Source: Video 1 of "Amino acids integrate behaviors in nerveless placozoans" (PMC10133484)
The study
The authors film the placozoan Trichoplax adhaerens, a small, flat animal with three cell layers and no recognised neurons or muscles. They describe its locomotion and feeding with and without food, then test how candidate signal molecules (amino acids and ATP) affect these behaviours.

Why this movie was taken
It is part of the baseline description of untreated behaviour. Clonal animals (Grell's strain H1) are on clean glass in artificial seawater, without food or added drug. The dish is lit from the sides against a black background, so animals appear pale on black; there is no fluorescent marker. The caption says seven animals are crawling freely; other bright spots are not identified. Pink, blue, green and yellow are tracks drawn over four animals, not stains. Single panel, 10X magnification, 300X time-lapse. Recordings in the study used 10 or 30 s intervals; which applies here is not stated. No clock or scale bar.

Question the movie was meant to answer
How do individual animals move over clean glass without food, in path, speed and body shape?

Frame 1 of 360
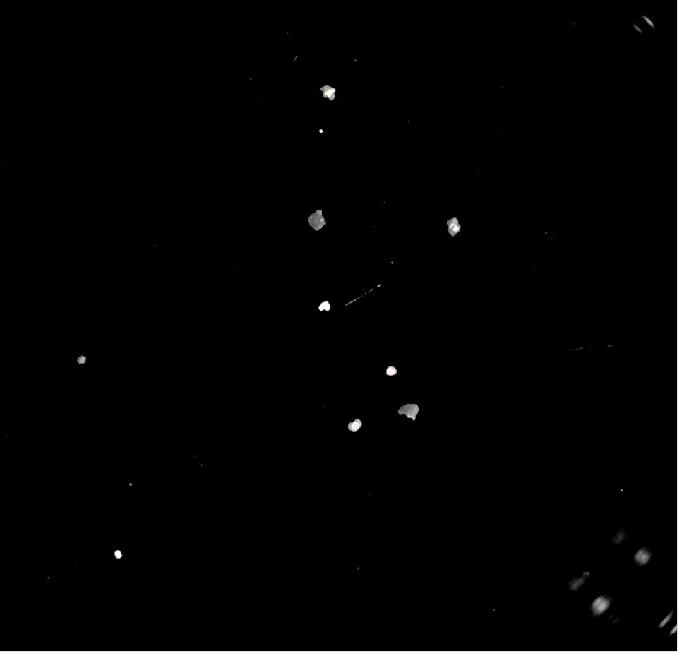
Each *Trichoplax* is a thin plate of tissue with no fixed head or tail. Other work shows that its lower epithelium carries beating cilia, which glide the animal over a surface, along with gland cells and the lipophil cells that release digestive contents onto algae. Above lie branching fibre cells and a thin upper epithelium whose cells can contract. Crawling and reshaping are therefore partly separate: cilia supply traction, while contraction and cell rearrangement change the outline. With no recognised synapses, cells probably coordinate through secreted peptides and small transmitters, plus mechanical coupling. On clean glass without food, the movie asks what path, speed and shape this system produces by itself, the baseline for later tests with amino acids and ATP.

At the start the animals are scattered and mostly separate, and they differ in posture. Two are broad, dim and irregularly lobed, as expected of a body spread thin on the glass. Several are small, compact and bright; because contrast comes from scattered side light, these are probably thicker, contracted or folded, though some may simply be smaller. Two others are lobed with bright centres, perhaps where tissue is raised. There are more bright bodies than the seven animals reported, so movement must identify the live ones. A single frame gives no direction or speed.

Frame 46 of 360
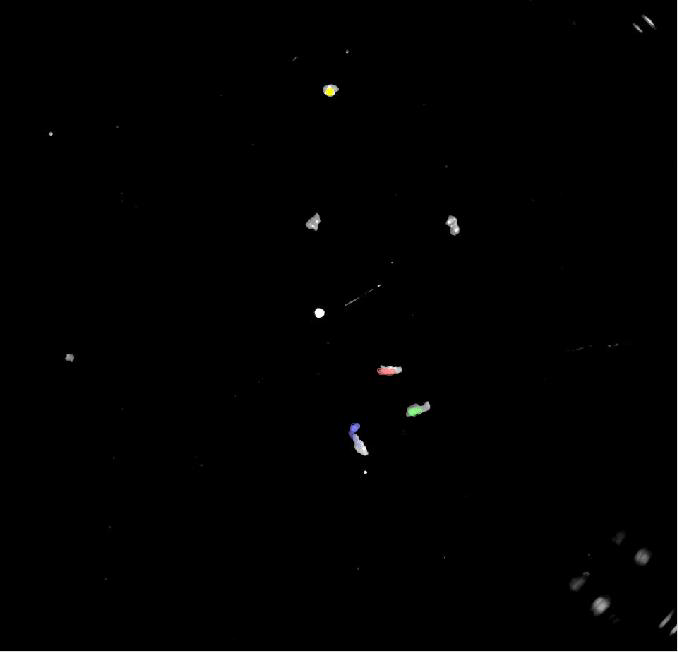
The animals keep changing shape while travelling little, as expected if ciliary traction in different parts of the body often disagrees. The pink-tracked animal draws out sideways, shifts one way, then comes back along its own path, so either end can probably lead, consistent with no fixed head. The green-tracked animal goes from lobed to strip-like, rounds up, and stretches again with little net travel. The blue-tracked one stays compact through frame 31, then elongates and leaves its starting place, perhaps because cilia at one end came to dominate; passive stretching by that traction and active contraction cannot be separated here. The yellow-tracked animal barely moves.

Compactness is therefore a passing posture in at least some animals, not simply small size. Four tracked plus three untracked central bodies, which reshape or creep, plausibly make up the seven. A bright body that stays compact, travels much faster and leaves the field may be drifting, swimming or another organism; its identity is unknown.

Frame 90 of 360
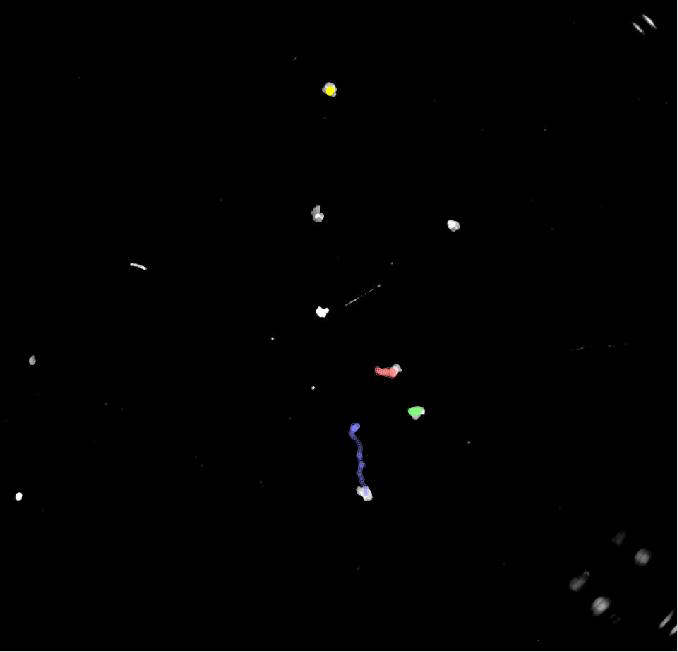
The blue-tracked animal has settled into persistent crawling. It keeps nearly one heading and ends several body lengths from its start, while its body goes from drawn out along the path to spread across it, elongated again, then compact. Elongation is therefore not required for travel. The cilia probably keep a net bias in one direction while contraction and cell rearrangement reshape the plate; beating itself is not resolved. What sets the heading is unknown, but nothing here shows an attractant.

Its neighbours lack that persistence. The pink-tracked animal goes one way and returns along the same line, and the green-tracked one sends out lobes, stretches and rounds up nearly in place. The yellow-tracked animal still stays put. The bright central animal alternates between rounded and lobed without travelling, and an upper untracked one contracts from two lobes to a compact, brighter body. Clonal animals on the same glass thus differ, perhaps in internal state or local surface contact.

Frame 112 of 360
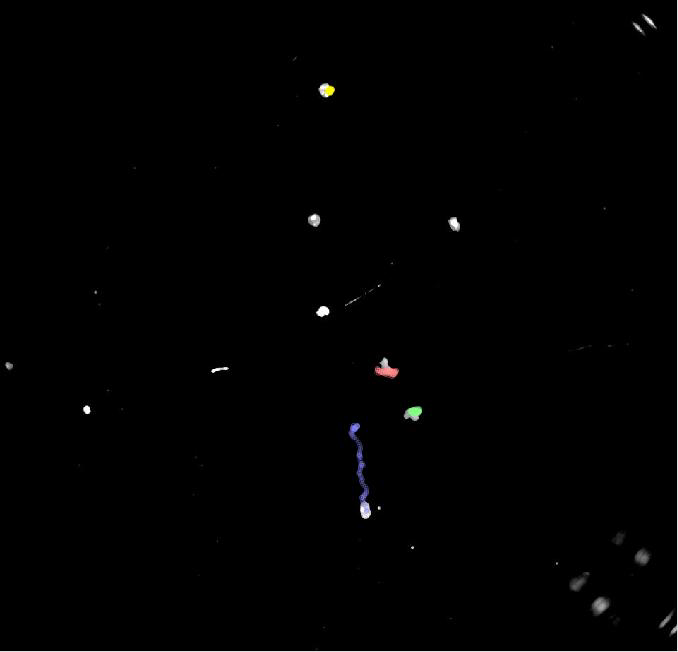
The blue-tracked animal keeps its heading after a short detour. It rounds up and edges sideways through about frame 101, then travels on as before and elongates along its path. A direction that survives this reshaping suggests that the ciliary bias is stored in the tissue, or repeatedly re-established across it, rather than set by body outline; a cue from outside is not excluded.

The pink-tracked animal lingers over its old trail, then by frame 112 pushes a lobe out at right angles to it, so it is not confined to one back-and-forth axis. The green-tracked animal spreads a lobe beyond its track, and the yellow-tracked one finally shifts by about half a body width. The untracked animals fold, stretch and round up almost in place, so reshaping goes on without net travel.

A stiff rod and a compact body cross the field much faster on different headings. Uniform drift cannot explain both, but circulating water or swimming could.

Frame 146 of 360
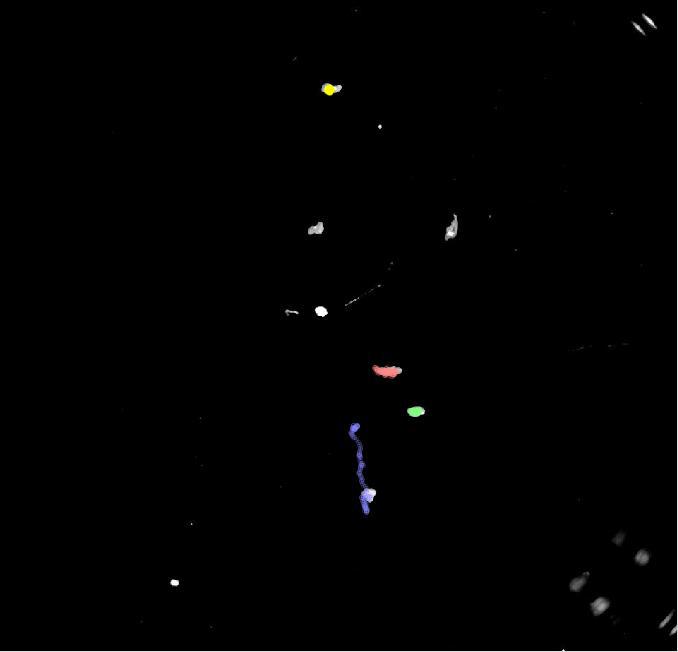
The blue-tracked animal reverses. It stalls at the end of its path through about frame 123, then backs up along its trail by roughly one body length, shortening and bulging to one side, with no U-turn evident. Its ciliary bias has probably flipped so that the former rear leads. The directional memory I proposed at frame 112 is therefore temporary at most; no visible obstacle or food explains the switch.

The pink-tracked animal withdraws its sideways lobe by frame 118, extends past one end of its track by frame 135, then past the other by frame 146, so its lobes look like brief trials that seldom become travel. The two upper untracked animals flatten from bright and compact into dimmer, irregular shapes, one drawing out a thin tail, while the central animal stays compact. The yellow-tracked one finally stretches.

Several fast bodies now share a general direction, favouring drifting in a current, while the seven animals hold to the glass.

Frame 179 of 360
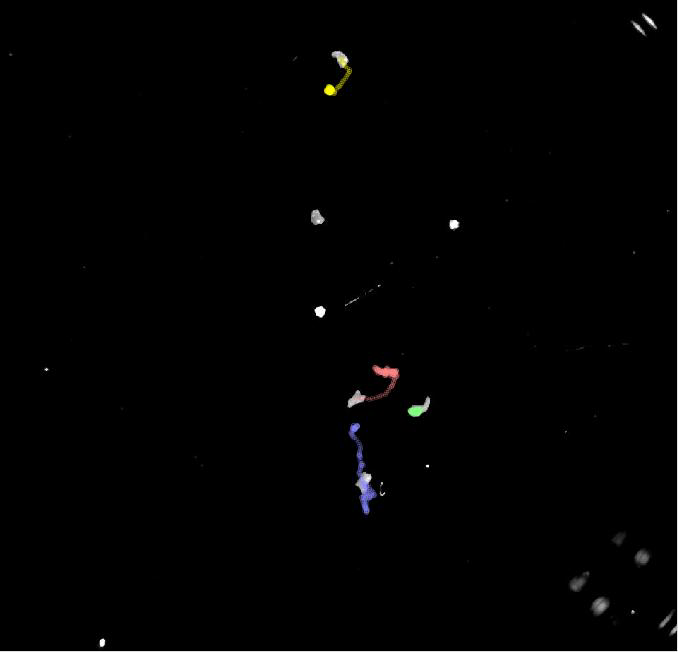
Two animals that had lingered now switch into sustained crawling, so staying put was a temporary state of the same tissue. The pink-tracked animal pushes out of its old back-and-forth zone by frame 157, stretches, and this time the rest of the body follows the lobe. The yellow-tracked one extends over the same frames and leaves its starting place by about frame 168. In both, the leading end bends first and the trailing body follows into a curved path, suggesting that cilia at the front steer while pliable tissue is drawn along. They leave in nearly opposite directions and curve in opposite senses, so by frame 179 their headings differ by only about 80 degrees; this argues against fixed handedness and gives a shared current or gradient little support. A drifting fragment passes about one body length from the pink-tracked animal at frames 157–160, but the lobe was already out by frame 154, when the fragment was some three body lengths away, so contact is an unlikely trigger for it.

The blue-tracked animal's reversal does not become a return journey; it backs up, slips forward again, then backs up once more over its trail. The last flip, near frame 172, coincides with the fragment arriving beside it, so an effect of contact is possible there. The upper right untracked animal draws in its tail and becomes compact and bright, its left neighbour stays spread, and the green-tracked one extends a lobe without leaving.

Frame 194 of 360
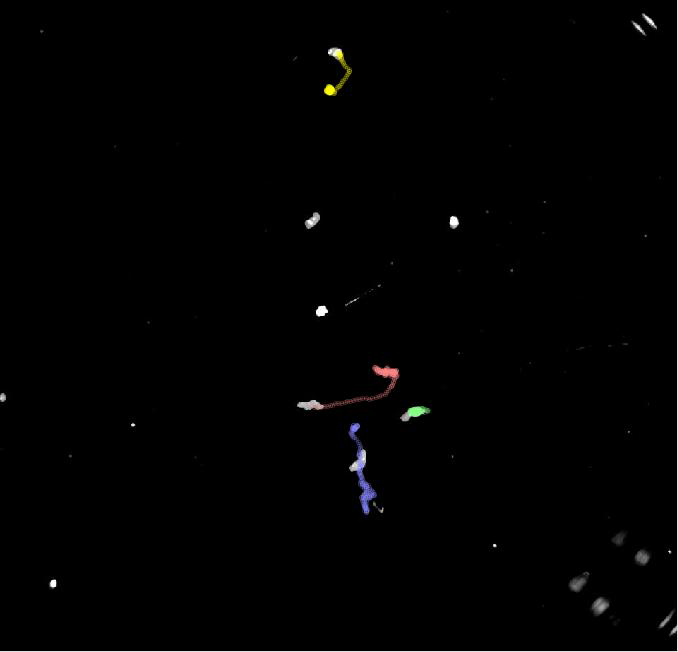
The pink-tracked animal has turned its departure into a sustained crawl. It covers roughly two body lengths on a nearly straight heading and narrows into a strip along its path, so cilia along most of its length probably now pull together. The yellow-tracked animal's run fades instead: after a small advance it draws in its bent body and stays compact and brighter from about frame 184. Starting a run therefore does not commit the tissue to continuing it.

The blue-tracked animal corrects my last note, since its reversal is becoming a return. It creeps back beyond the midpoint of its trail, still changing outline. Reversed polarity could explain this, but so could following mucus or another residue left on the glass.

The green-tracked animal extends one end, retracts it by frame 191, then extends the opposite end, so either side can lead but neither captures the whole body. Fast bodies now move in opposing directions, weakening my shared-current reading; circulating water or swimming remains possible.

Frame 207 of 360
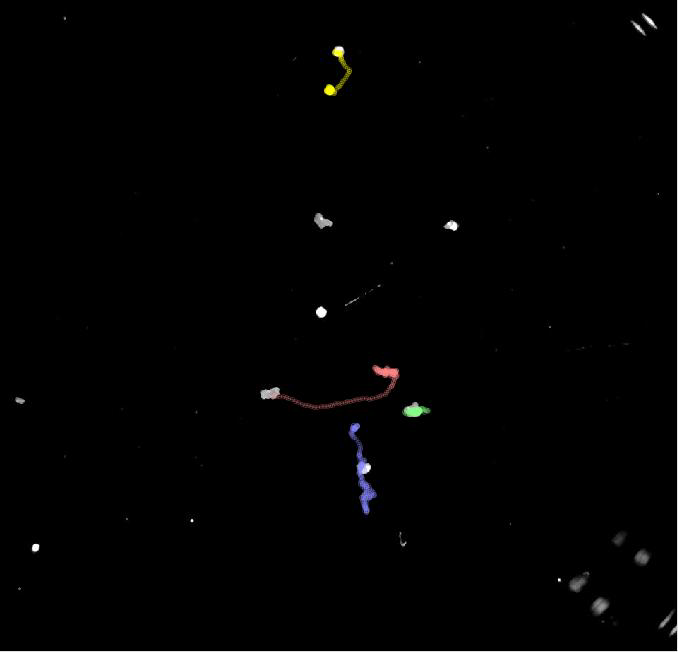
The pink-tracked animal keeps its pace through a modest change of outline. It advances at a nearly even rate for about one and a half body lengths, although it begins as a narrow strip and ends about a fifth shorter and broader as its trailing end catches up. Its long axis stays close to its path throughout, so this does not show that length or posture is irrelevant to traction. Cilia probably keep the same net bias while contraction or cell rearrangement reshapes the plate above them. Its heading bends gently and keeps the turning sense of its departure, perhaps because ciliary traction is slightly uneven between its two sides.

The blue-tracked animal corrects my reading at frame 194: its return stops partway. It draws in to a compact, brighter body by about frame 201, then slips slightly back toward the far end of its trail, so any guidance by residue is weak or easily overridden.

The green-tracked animal withdraws its lobe onto old ground, while the yellow-tracked animal stays compact. The upper left untracked animal hooks, stretches and re-lobes, shifting only about half a body length, whereas the central one stays rounded.

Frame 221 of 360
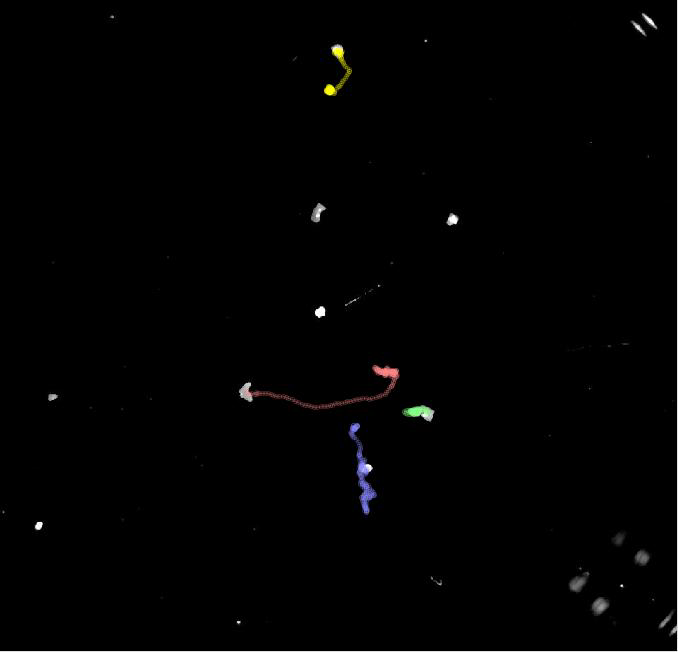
The pink-tracked animal's steady crawl now weakens as its strip draws in to a compact plate. It covers a little over one body length, more than half of it before frame 212, then drops to less than half its earlier pace. The body is already short and rounded by about frames 212–215, and only from about frame 218 does it spread across the direction of travel. Slowing therefore comes before the crosswise posture and cannot be caused by it. Perhaps contraction disturbs the shared stroke direction, or a loss of agreement among the cilia lets the strip shorten. Its heading also bends back the other way, so the constant turning sense I noted at frame 207 does not hold.

The green-tracked animal follows an extended end with more of its body by frame 221, then hooks that end sideways: a short advance, not yet a departure. The blue-tracked animal slips toward the far end of its trail, stretches, then returns and compacts, suggesting that neither ciliary direction is winning. The upper left animal re-lobes until its long axis lies roughly across its former one, moving little. The yellow-tracked and central animals stay compact in place.

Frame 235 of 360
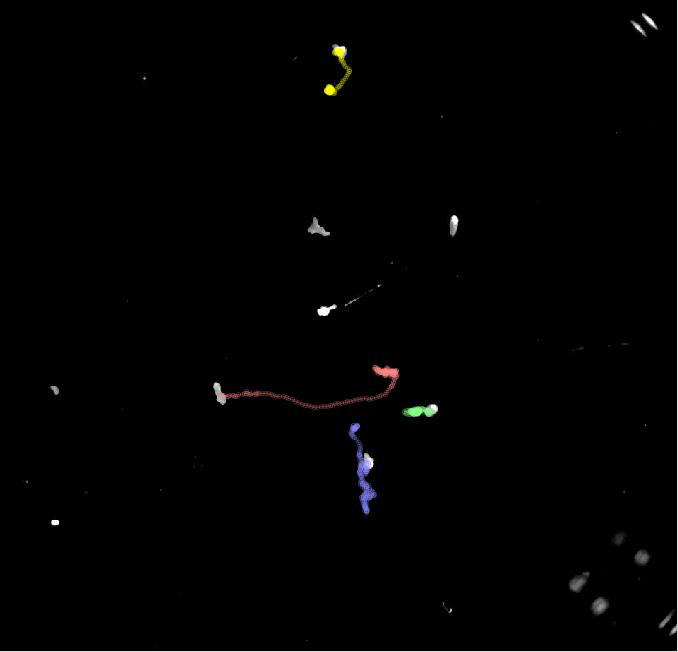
The pink-tracked animal now crawls broadside, but at only about 60% of the pace it kept as a lengthwise strip (roughly 0.08 against 0.13 body lengths per frame). It covers a little over one body length, first as an irregular lobed plate, then as a narrow strip lying across its path by frame 235. Its cilia can probably keep a shared bias when the plate is stretched sideways, so the long axis does not define the front; the lower pace leaves open that traction is less well coordinated in this posture.

The green-tracked animal gathers its hooked body into a compact, brighter mass at the end that had led. Here retraction pulls the rear up to the front, turning an extension into a short net advance. The central animal, long rounded, pushes out a slender process from about frame 233, pointing toward a stationary streak; contact or sensing is only a guess. The upper right animal elongates, and its left neighbour becomes three-lobed while shifting less than a body length. The blue-tracked animal stretches slightly back toward its start, and the yellow-tracked one hardly moves.

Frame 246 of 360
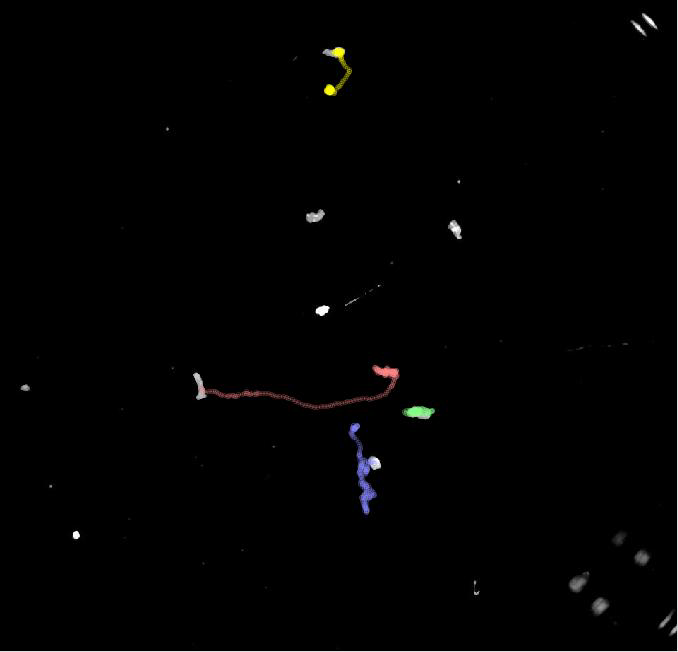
The pink-tracked animal keeps crawling at its broadside pace, supporting the idea that its cilia can share a bias even when the plate is stretched sideways. It covers a little under one body length, about 0.08 body lengths per frame as before, but its heading swings toward one end of the strip. Motion thus goes from about 60 to about 40 degrees off the long axis, more oblique than crosswise, while that end lengthens by frame 246. The leading end may be starting to redirect the plate, stretching by contraction or cell rearrangement while traction acts along the strip.

The blue-tracked animal shows a lobe becoming movement: it pushes one out at right angles to its old trail by frame 241, then the body gathers into it and lies compact beside the trail by frame 246. The green-tracked animal instead slips back over its old ground and spreads, so the net advance I reported at frame 235 was temporary. The central animal has withdrawn its process by frame 237, leaving no evidence of a lasting response to the streak. The yellow-tracked animal, long compact, extends a thin, dim lobe from about frame 244, while the two upper animals re-lobe with little travel.

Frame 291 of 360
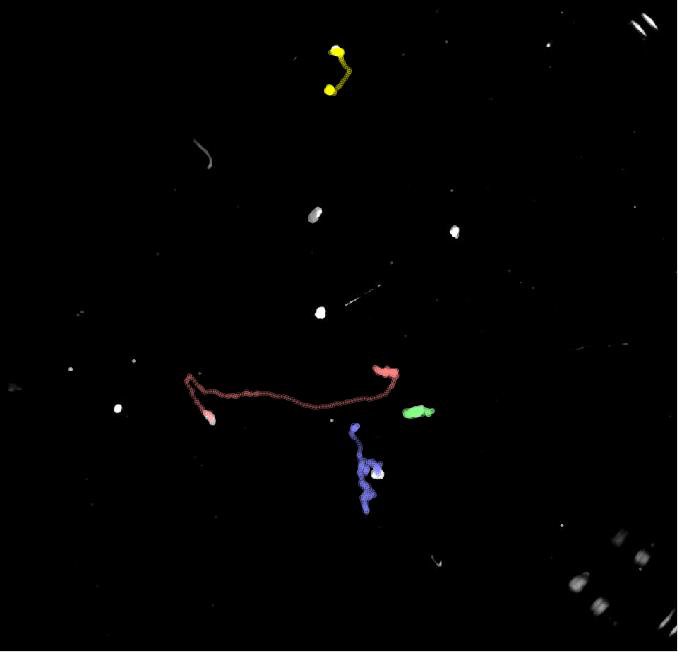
The pink-tracked animal ends its long crawl by reversing sharply. It stops travelling broadside and shifts a short way toward one end of its strip, moving faster while it goes end-first, and by frame 261 the strip lies along a new path that leads back at a steep angle with the opposite end in front. No gradual U-turn is evident, so ciliary bias probably flipped along the body; in other work, Trichoplax cilia were seen to change stroke direction together and to reverse within a second (PMC4558020). The new path diverges from the old one, so following residue is unlikely here. Most of the retreat happens by about frame 269; the animal then becomes short and lobed and only creeps, perhaps because its cilia no longer agree on a direction.

The yellow-tracked animal lengthens its lobe, replaces it with one at another margin and has withdrawn both by frame 269, and the green-tracked one extends an end beyond its old ground, then draws it back, so neither trial becomes travel. The blue-tracked animal reshapes beside its trail, gaining about half a body width. The upper right animal contracts, stretches and contracts again in place. The central one again pushes a lobe to the streak's side around frames 278–282 and has withdrawn it by frame 284, so local sensing there remains possible but unproven.

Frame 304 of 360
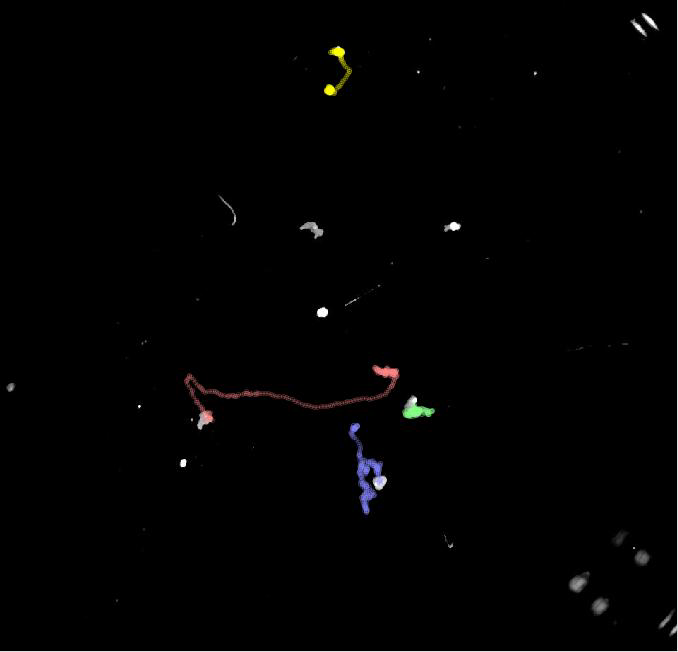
The animals are mostly testing new directions, and any margin of the plate can apparently send out a lobe. The green-tracked animal, which had mainly extended its ends, pushes tissue out from its side, roughly at right angles to its old ground. The process appears by about frame 297, is slender at frame 300 and broader by frame 304. More tissue may be flowing into it, but the drawn track hides the rest of the body.

The pink-tracked animal stops creeping forward and by frame 300 spreads a lobe across its retreat path, with little net travel. This supports my idea that its cilia no longer share a direction. A drifting body passes about two body lengths away, but a response to it is only a guess.

The upper left animal changes most, stretching and then bending into a dim, lobed plate while shifting about two-thirds of a body length. Its right neighbour stays compact until a small process appears at about frame 302. The blue-tracked animal alternately lengthens and rounds up, gaining about half a body width; the central and yellow-tracked animals hardly move.

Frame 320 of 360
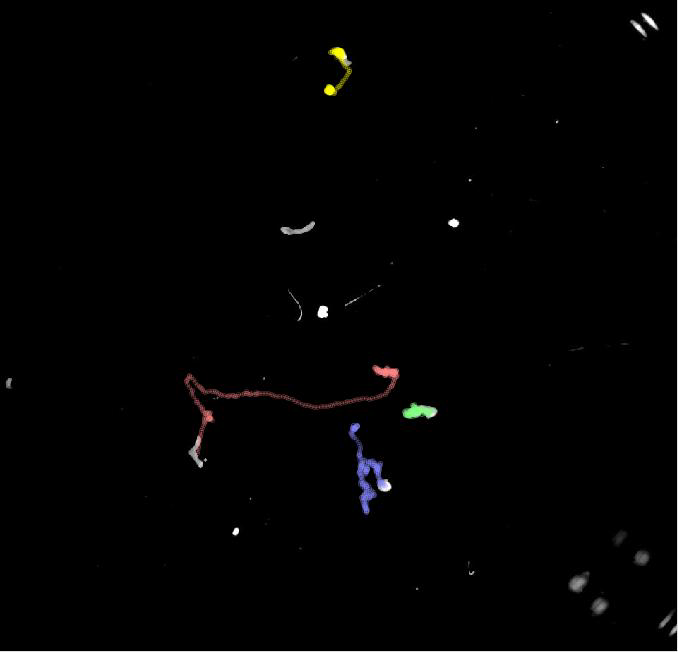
The pink-tracked animal turns one of its trial lobes into travel, ending the stall I noted at frame 304. By frame 312 the lobe has drawn the body out into a strip on a new heading. By frame 320 the animal has crept about one body length and its front has bent to the other side. Probably cilia along the strip agreed again once one end dominated.

The upper left animal pivots instead. From frame 307 it is a smooth strip whose one end sweeps round steadily, turning it well over a right angle while its centre shifts less than half a body length. Unequal traction at the two ends would turn a plate this way, though active bending could contribute.

The green-tracked animal withdraws its side process by about frame 315, so tissue did not keep flowing into it as I suggested, then extends an end slightly. The upper right animal retracts its process and the yellow-tracked one puts out a small lobe by frame 320. The central animal stays compact as a filament drifts nearer.

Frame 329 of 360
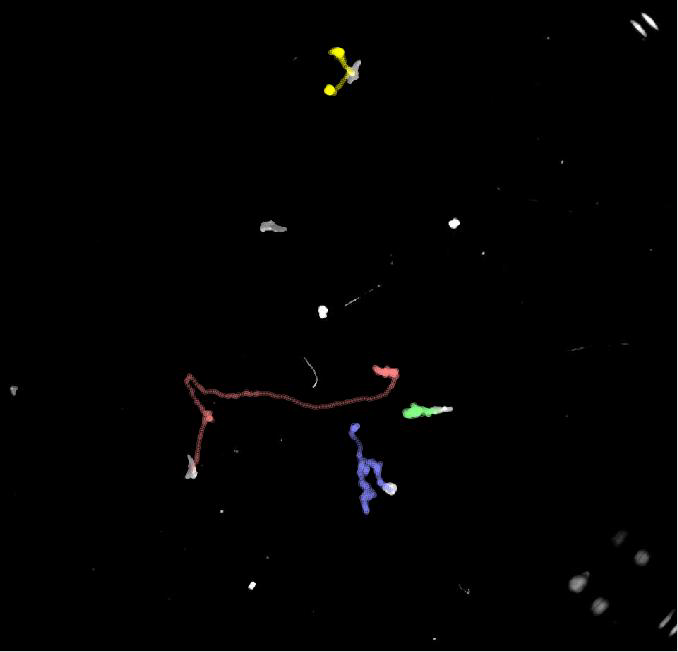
The yellow-tracked animal restarts crawling after its long pause, so that compact state was a reversible stop. The small lobe seen at frame 320 leads, and by about frame 325 much of the body has followed it back along its own trail. By frame 329 it lies at the trail's bend, dimmer and spread to the far side. Reversed ciliary bias could explain this, but residue following is possible for the first part.

The upper left animal changes from pivoting to travel, gliding end-first by most of a body length with a broad front and thin rear, about as fast as the pink-tracked animal did when it was a lengthwise strip. The rear has drawn in by frame 329. Its two ends, probably unequal in traction before, now seem to pull together.

The green-tracked animal steadily draws one end into a narrow process beyond its old ground, still only a trial. The pink-tracked animal slows a little and shortens by about a quarter: its bent front draws back and spreads across the path, leaving a tapered rear. The central animal stays compact as the filament drifts past, showing no visible response.

